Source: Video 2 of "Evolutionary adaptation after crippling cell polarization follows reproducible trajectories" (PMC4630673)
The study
The authors delete BEM1 in Saccharomyces cerevisiae (W303), let populations evolve for about 1000 generations, and test what happens to growth and polarization. Bem1 is a regulator of the small GTPase Cdc42; it recruits Cdc42 and its activator Cdc24 to the membrane. Yeast must polarize to one site before it can bud, so budding is used as a proxy for polarization.

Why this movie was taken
It is part of the basic description of bem1∆ cells before the evolution experiment. It shows a microcolony that grew from one bem1∆ spore, obtained by sporulating a BEM1/bem1∆ diploid. The cells are in a microfluidic channel with constant media supply. Single panel, label-free DIC (60× oil objective), no fluorescent marker. One frame every 3 min; the printed clock (hh:mm) runs from 00:00 to 06:00. The frames carry the label "germinating spores", but several cells are already present at the start. No scale bar.

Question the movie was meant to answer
How do individual cells in a bem1∆ microcolony grow and bud over time, what becomes of them, and how alike are they?

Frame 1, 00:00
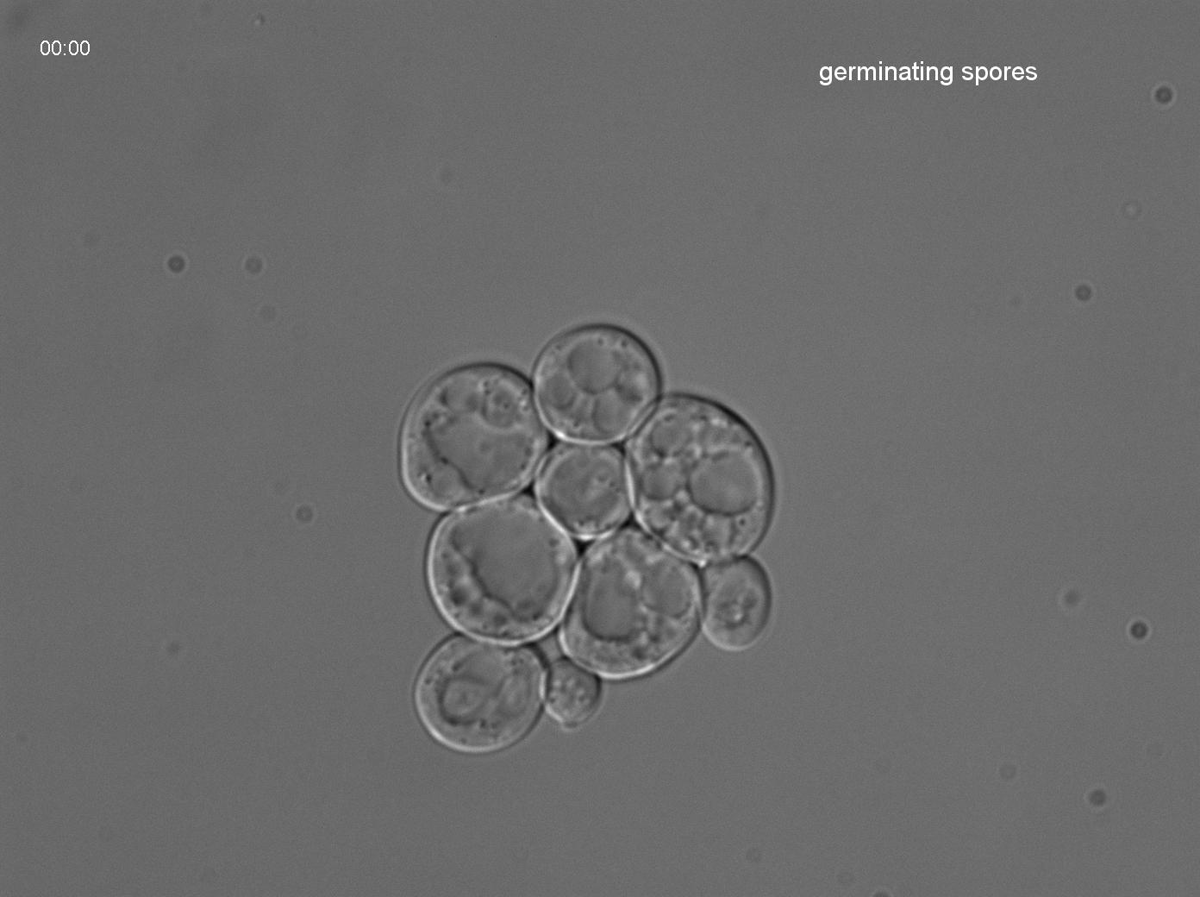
A budding yeast cell divides only if it first picks one spot on its cortex. There, Cdc42-GTP gathers into a single patch that directs actin cables, secretory vesicles and septins, so that growth goes into a bud. Bem1 normally reinforces this patch by bringing the activator Cdc24 to sites where Cdc42 is already active, a positive feedback. Without Bem1, a patch must form by weaker routes, probably slowly and unreliably, while biosynthesis continues and the cell swells evenly. The movie asks how often each cell still manages to bud, and at what cost.

This colony has already divided several times: nine cell bodies descend from one spore, so polarization without Bem1 is impaired but not abolished. The cells are strikingly unequal. Four are large and rounded, as expected if growth continued isotropically during long delays before budding, though size alone cannot show that history. Their vacuoles, smooth compartments in DIC, fill much of the cell, so part of their volume is vacuole rather than cytoplasm. Two small bodies lie at the colony's lower edge. The smallest, beside the lowest large cell, has a faint nub at its free end, so it is probably a cell beginning to bud. The other, below the rightmost cell, is a bud or a recent daughter; a still frame cannot say whether it remains attached, or which neighbour made it.

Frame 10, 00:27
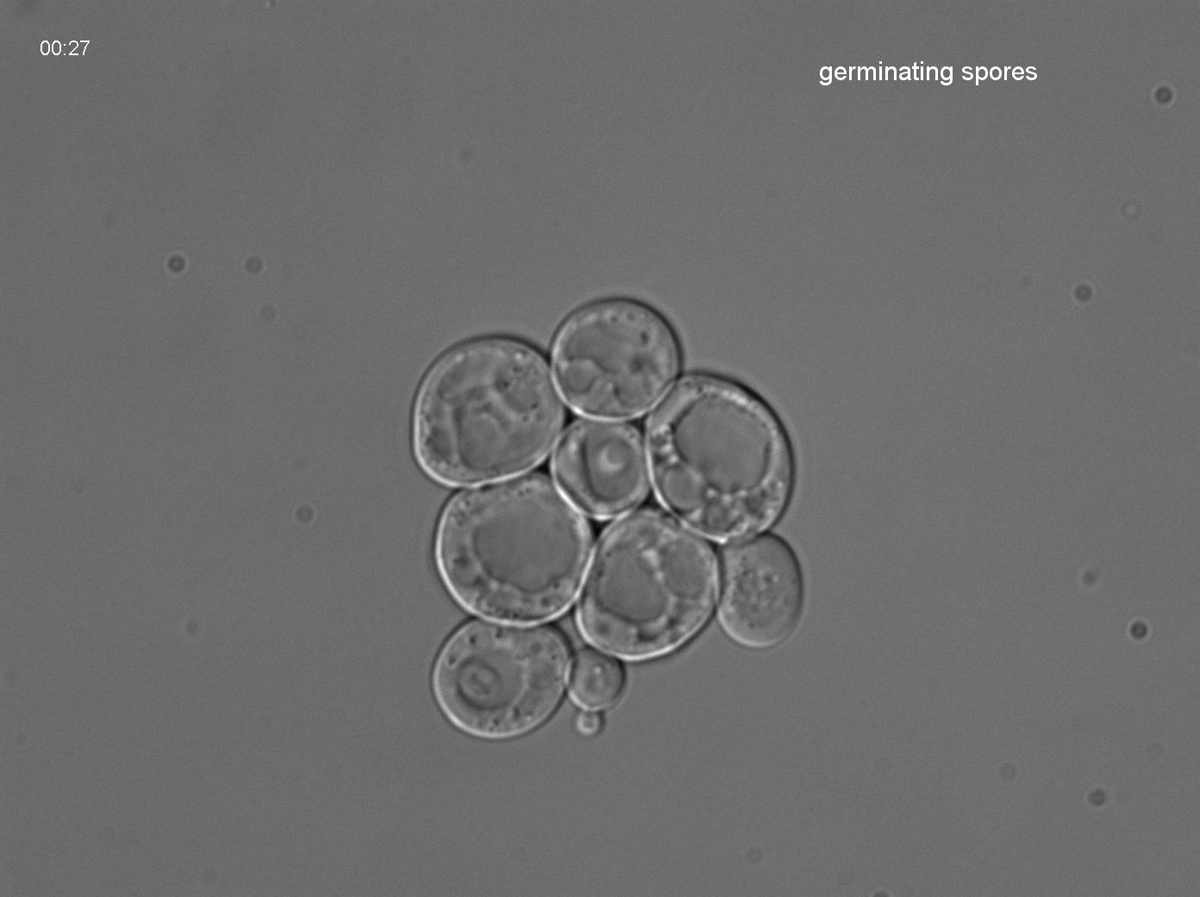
The smallest cell is building a bud of its own. A nub barely visible at its free end at the start has become a small round bud joined by a narrow neck, so its polarity site was set before the movie began. Wild-type daughters usually pass a size threshold before budding, so it is striking that the smallest cell buds while no new bud appears on its much larger neighbours. Large size evidently does not guarantee a usable Cdc42 patch.

The body below the rightmost large cell grows by roughly a fifth in each dimension, whereas that large cell hardly changes. Such uneven growth fits a bud fed by its mother's secretion, though a young daughter growing independently is not excluded. Several large cells widen slightly without budding, consistent with slow isotropic growth. The rightmost cell's main vacuole also enlarges, probably by fusion of smaller ones, so vacuole and cytoplasm are being redistributed without overall growth.

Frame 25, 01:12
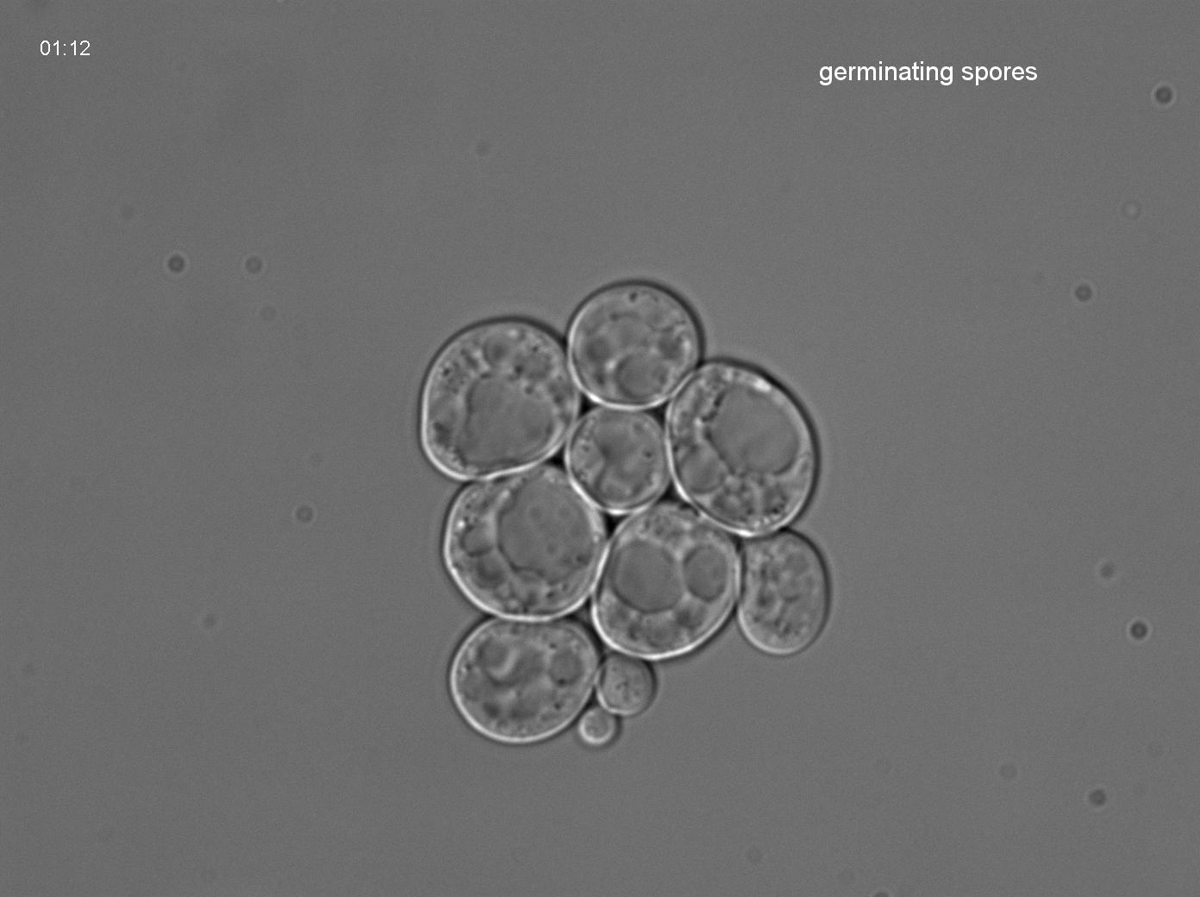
Polarized growth continues only in the smallest cell. Its bud widens by about half, roughly a threefold gain in volume if spherical, while the mother body barely changes. Secretion is evidently directed into the bud, so this cell can maintain a growth site without Bem1.

No other cell shows a new bud after 72 minutes. In a wild-type spore colony that the authors filmed in a similar channel, cell number doubles about every 2–3 h, so several of eight unsynchronised wild-type cells would have budded in this time. Most of the large cells instead widen by only a few percent all round. Biosynthesis therefore continues, probably while no Cdc42 patch is strong enough to start a bud, although DIC cannot separate that from an earlier cell-cycle delay.

The oval body below the rightmost cell grows more slowly than before and now shows several vacuole-like compartments. It may be a bud nearing full size or a young daughter. Vacuoles also rearrange in unbudded cells, so this remodelling does not signal budding; focus may contribute to their changing appearance.

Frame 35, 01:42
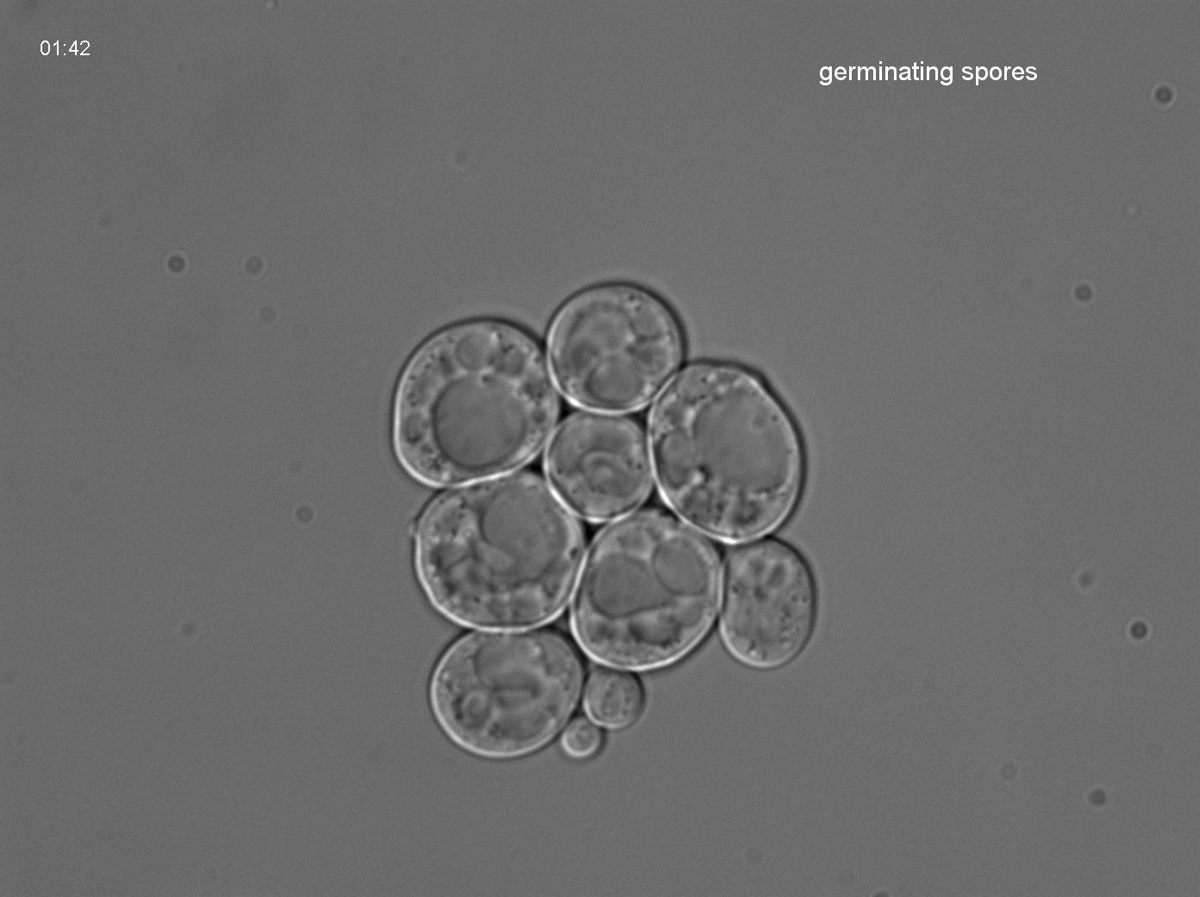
Growth without Bem1 is still mostly isotropic. The large cells, the central cell and the oval body each widen by roughly 2–6% in half an hour, so biosynthesis continues, and no unmistakable new bud appears. Slight irregularities in outline, on the free flank of the large cell above the lowest one and on the outer shoulder of the rightmost cell, could be incipient buds. They are too small to call and count only if they grow.

The smallest cell's bud has slowed, gaining only a tenth or less in width, while its mother body widens by perhaps 3%, close to the measurement limit. Most of the relative growth therefore still goes into the bud, but much more slowly than before. In wild type, growth turns isotropic within the bud before mitosis but stays largely confined to it, and nothing here clearly departs from that.

Vacuoles keep remodelling: the upper-left cell's main vacuole rounds up and the lowest cell's reshape repeatedly, without any budding.

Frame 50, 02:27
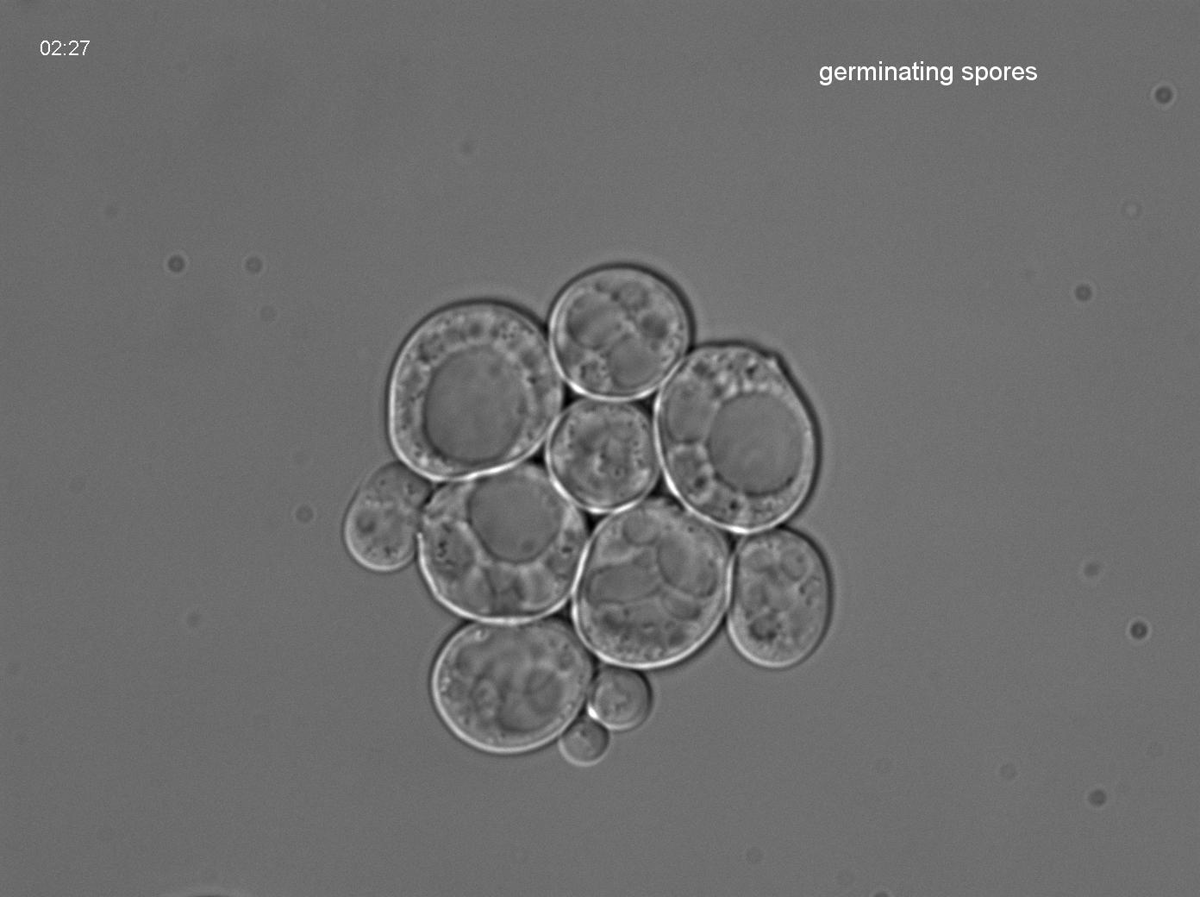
A large cell has finally polarized, and its bud then grows quickly. The irregularity on the free flank of the cell above the lowest one was an incipient bud: it is a clear nub by 01:45 and about half its mother's width by 02:27. The mother meanwhile keeps its size, whereas most unbudded neighbours widen by roughly 5% all round. Secretion has evidently been redirected into the bud, probably along actin cables from a Cdc42 patch. This suggests that establishing the site is the main difficulty without Bem1, rather than supplying growth once it exists, although the cell's earlier wait was not seen in full.

The rightmost cell's shoulder has become a small persistent point but not a bud. It could be a stalled polarity site or a wall scar. In the upper-left cell, the main vacuole widens by about a fifth as smaller compartments disappear, consistent with fusion and swelling; some of its enlargement may therefore be vacuolar. The smallest cell's bud widens by about a tenth, and by 02:24 a bright spot marks the mother's cortex beside the neck, of unclear nature so far.

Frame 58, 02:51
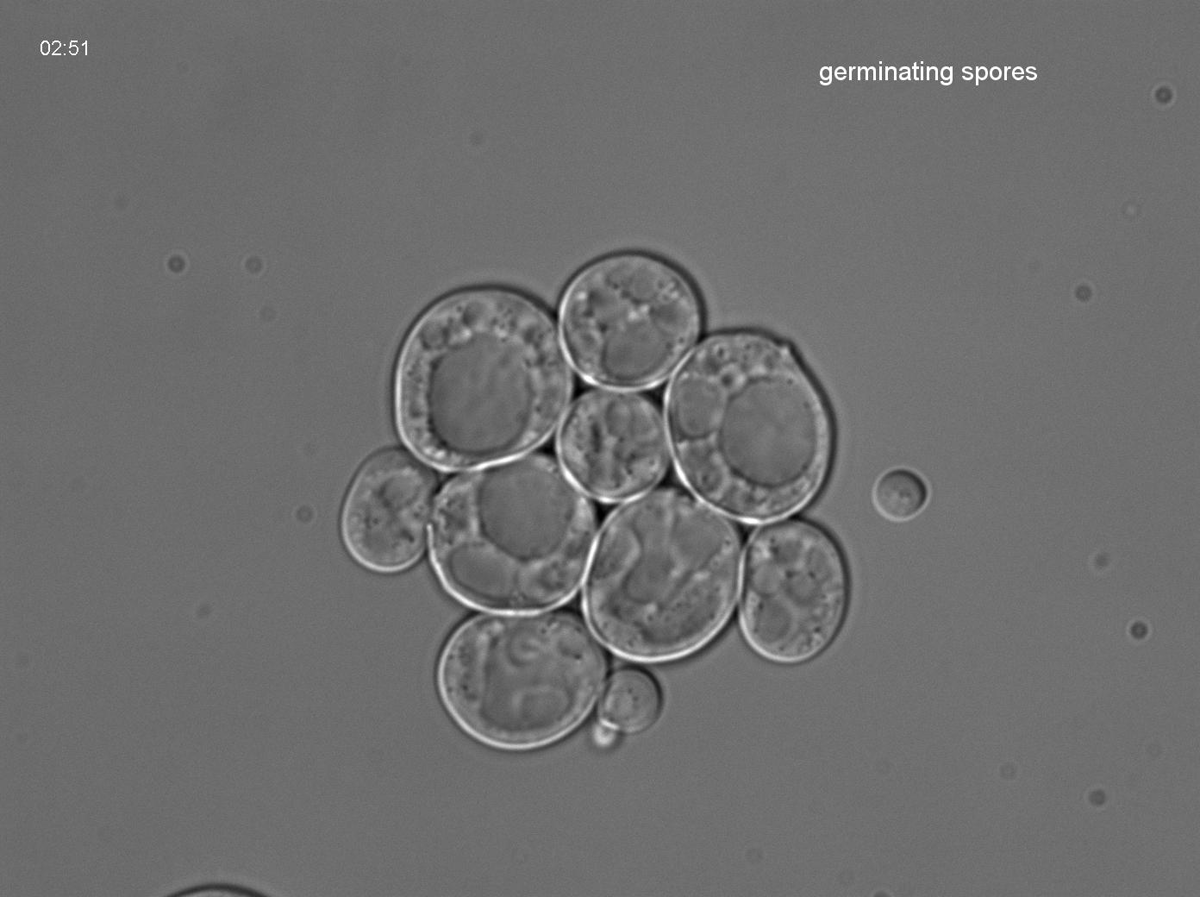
The smallest cell loses its bud, most likely because the daughter separates, and a new outgrowth starts beside the old neck. The bud pivots about the neck at 02:30. By 02:36 it is gone, and an intact round cell of about the same size lies free beyond the rightmost cell. The transfer itself is not seen, but medium flow probably carried it there. Chitinase and glucanases normally cut the septum wall after cytokinesis, though flow could also have torn a weak neck. The mother keeps its size and does not visibly collapse. The bright spot, already on its cortex before the daughter left, is a small bead at 02:36 and half as wide again by 02:51. Steady growth makes it probably the next bud rather than wall remnant or leaked material.

More than 2.5 h passed between bud emergence and separation. A wild-type spore colony in a similar channel doubles every 2–3 h, so this cell was somewhat slow even after polarizing, perhaps because it is so small.

The flank bud widens and lengthens by roughly 15% while its mother stays constant, so growth remains directed into the bud. The other large cells widen only a few percent without budding, and the rightmost cell's point is still stalled.

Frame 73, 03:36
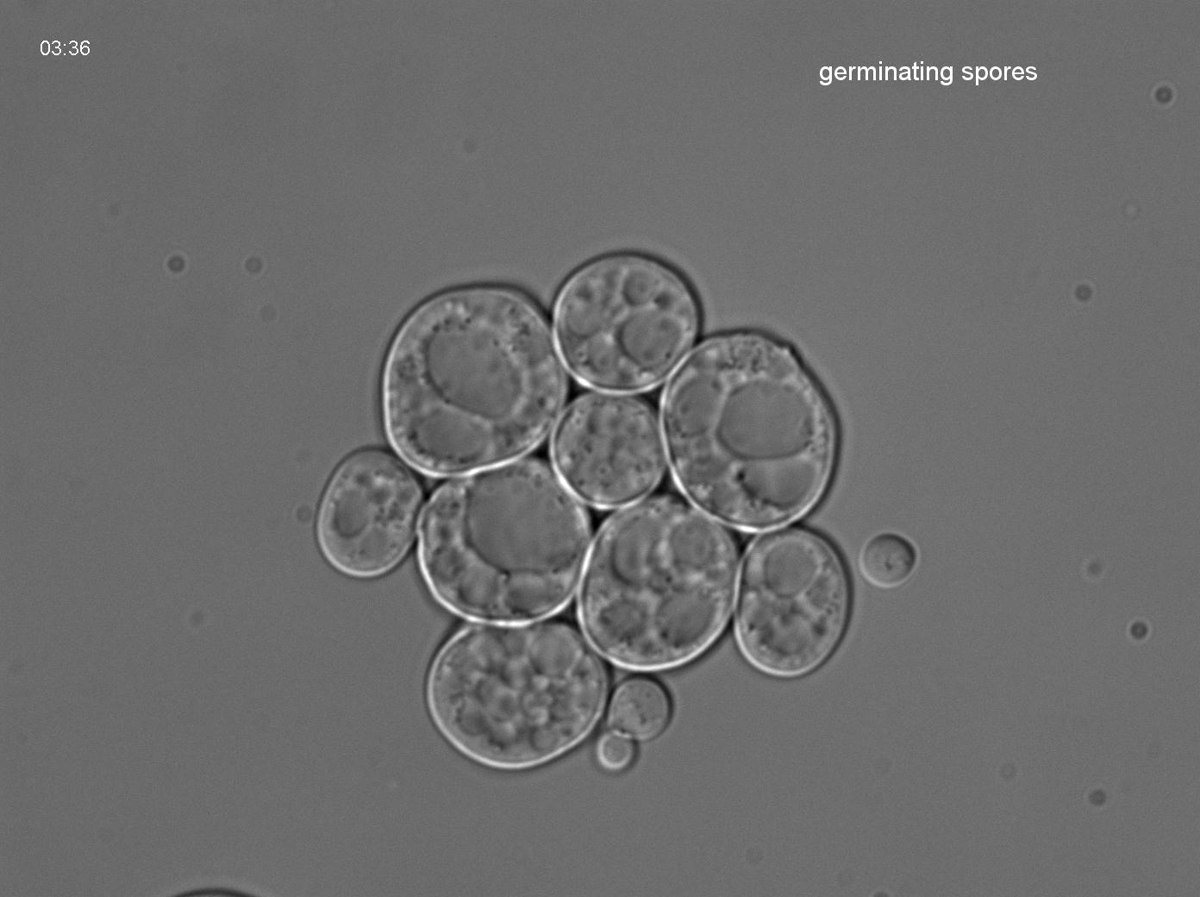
The smallest cell has polarized again without any visible pause. The bead at its old neck rounds up into a distinct bud by about 03:03 and is more than half its mother's width by 03:36, while the mother barely changes. Budding beside the last division site fits the haploid axial pattern, in which a septin-associated landmark acts through the Rsr1 GTPase module to place Cdc42 (PMC10617600). Such a landmark may partly compensate for missing Bem1 here, though the larger cells should have landmarks too. The freed daughter drifts in and out of contact with the colony and remains unbudded, with little growth.

The flank bud now mostly fattens: it widens by about 15% but lengthens by only about 4%, while its mother widens by 3–4%. Its growth has slowed and become rounder, as in a bud past its apical phase, yet the bud still gains far more in proportion than its mother. The other large cells enlarge slightly without budding. In the lowest cell, the vacuole has divided into many small compartments, and several neighbours show milder fission. Vacuoles fragment under osmotic or other stress and during inheritance; with no new bud on these cells, the trigger is unclear.

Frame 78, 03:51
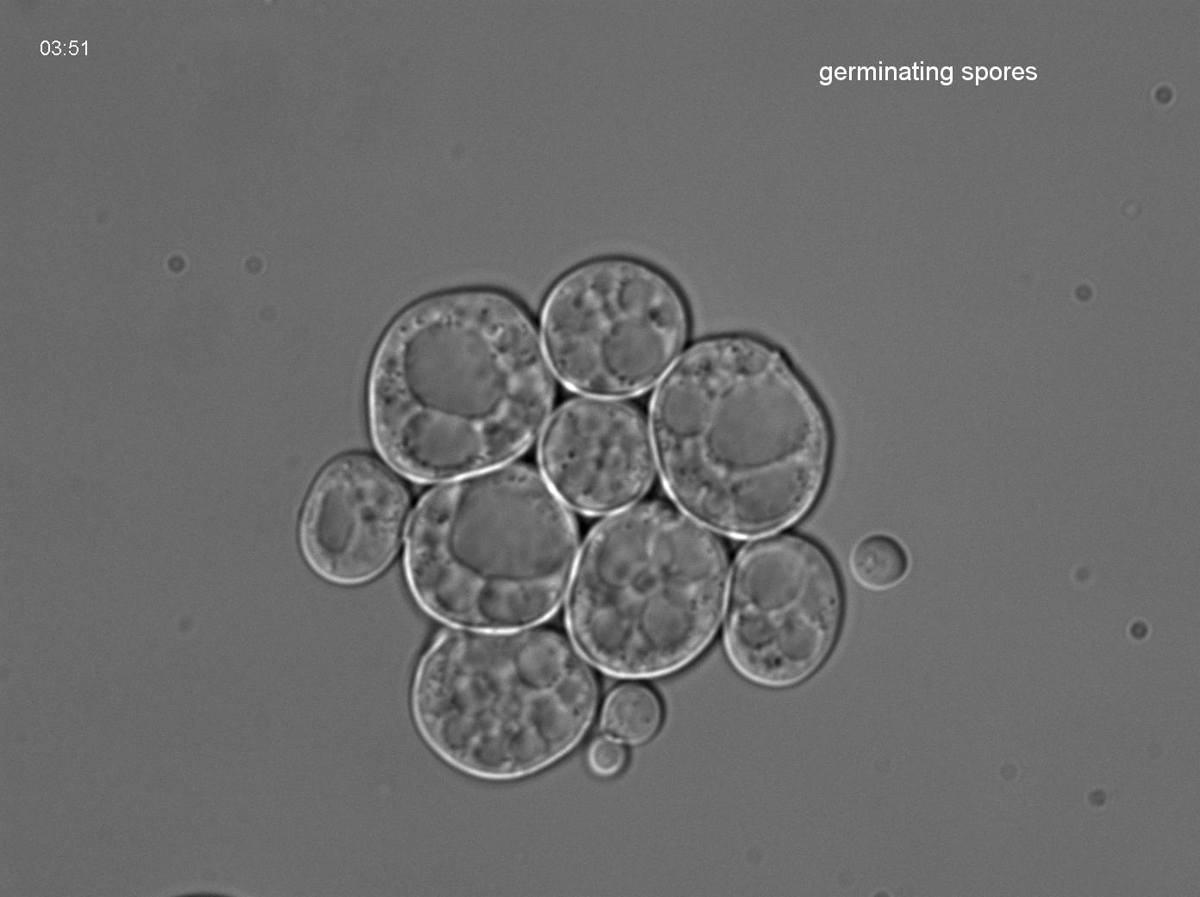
Growth without Bem1 remains mostly isotropic, and no new bud is certain. The large cells widen by only a few percent at most, and the rightmost cell's point stays stalled. The lowest cell, however, develops a slight corner on its outer shoulder, beside its contact with the cell above. This could be a new polarity site, but deformation against the neighbour is also possible; only continued outgrowth would show that secretion is focused there.

In the same cell, the many small vacuolar compartments give way to fewer, larger ones, most likely by fusion. The earlier fragmentation was therefore reversible, which argues against irreversible damage, although changing focus may exaggerate the difference.

The flank bud gains about 3% in each dimension in a quarter of an hour while its mother gains about 1%, so growth still favours the bud. The smallest cell's bud slows markedly after its fast start, and the freed daughter stays unbudded with almost no growth.

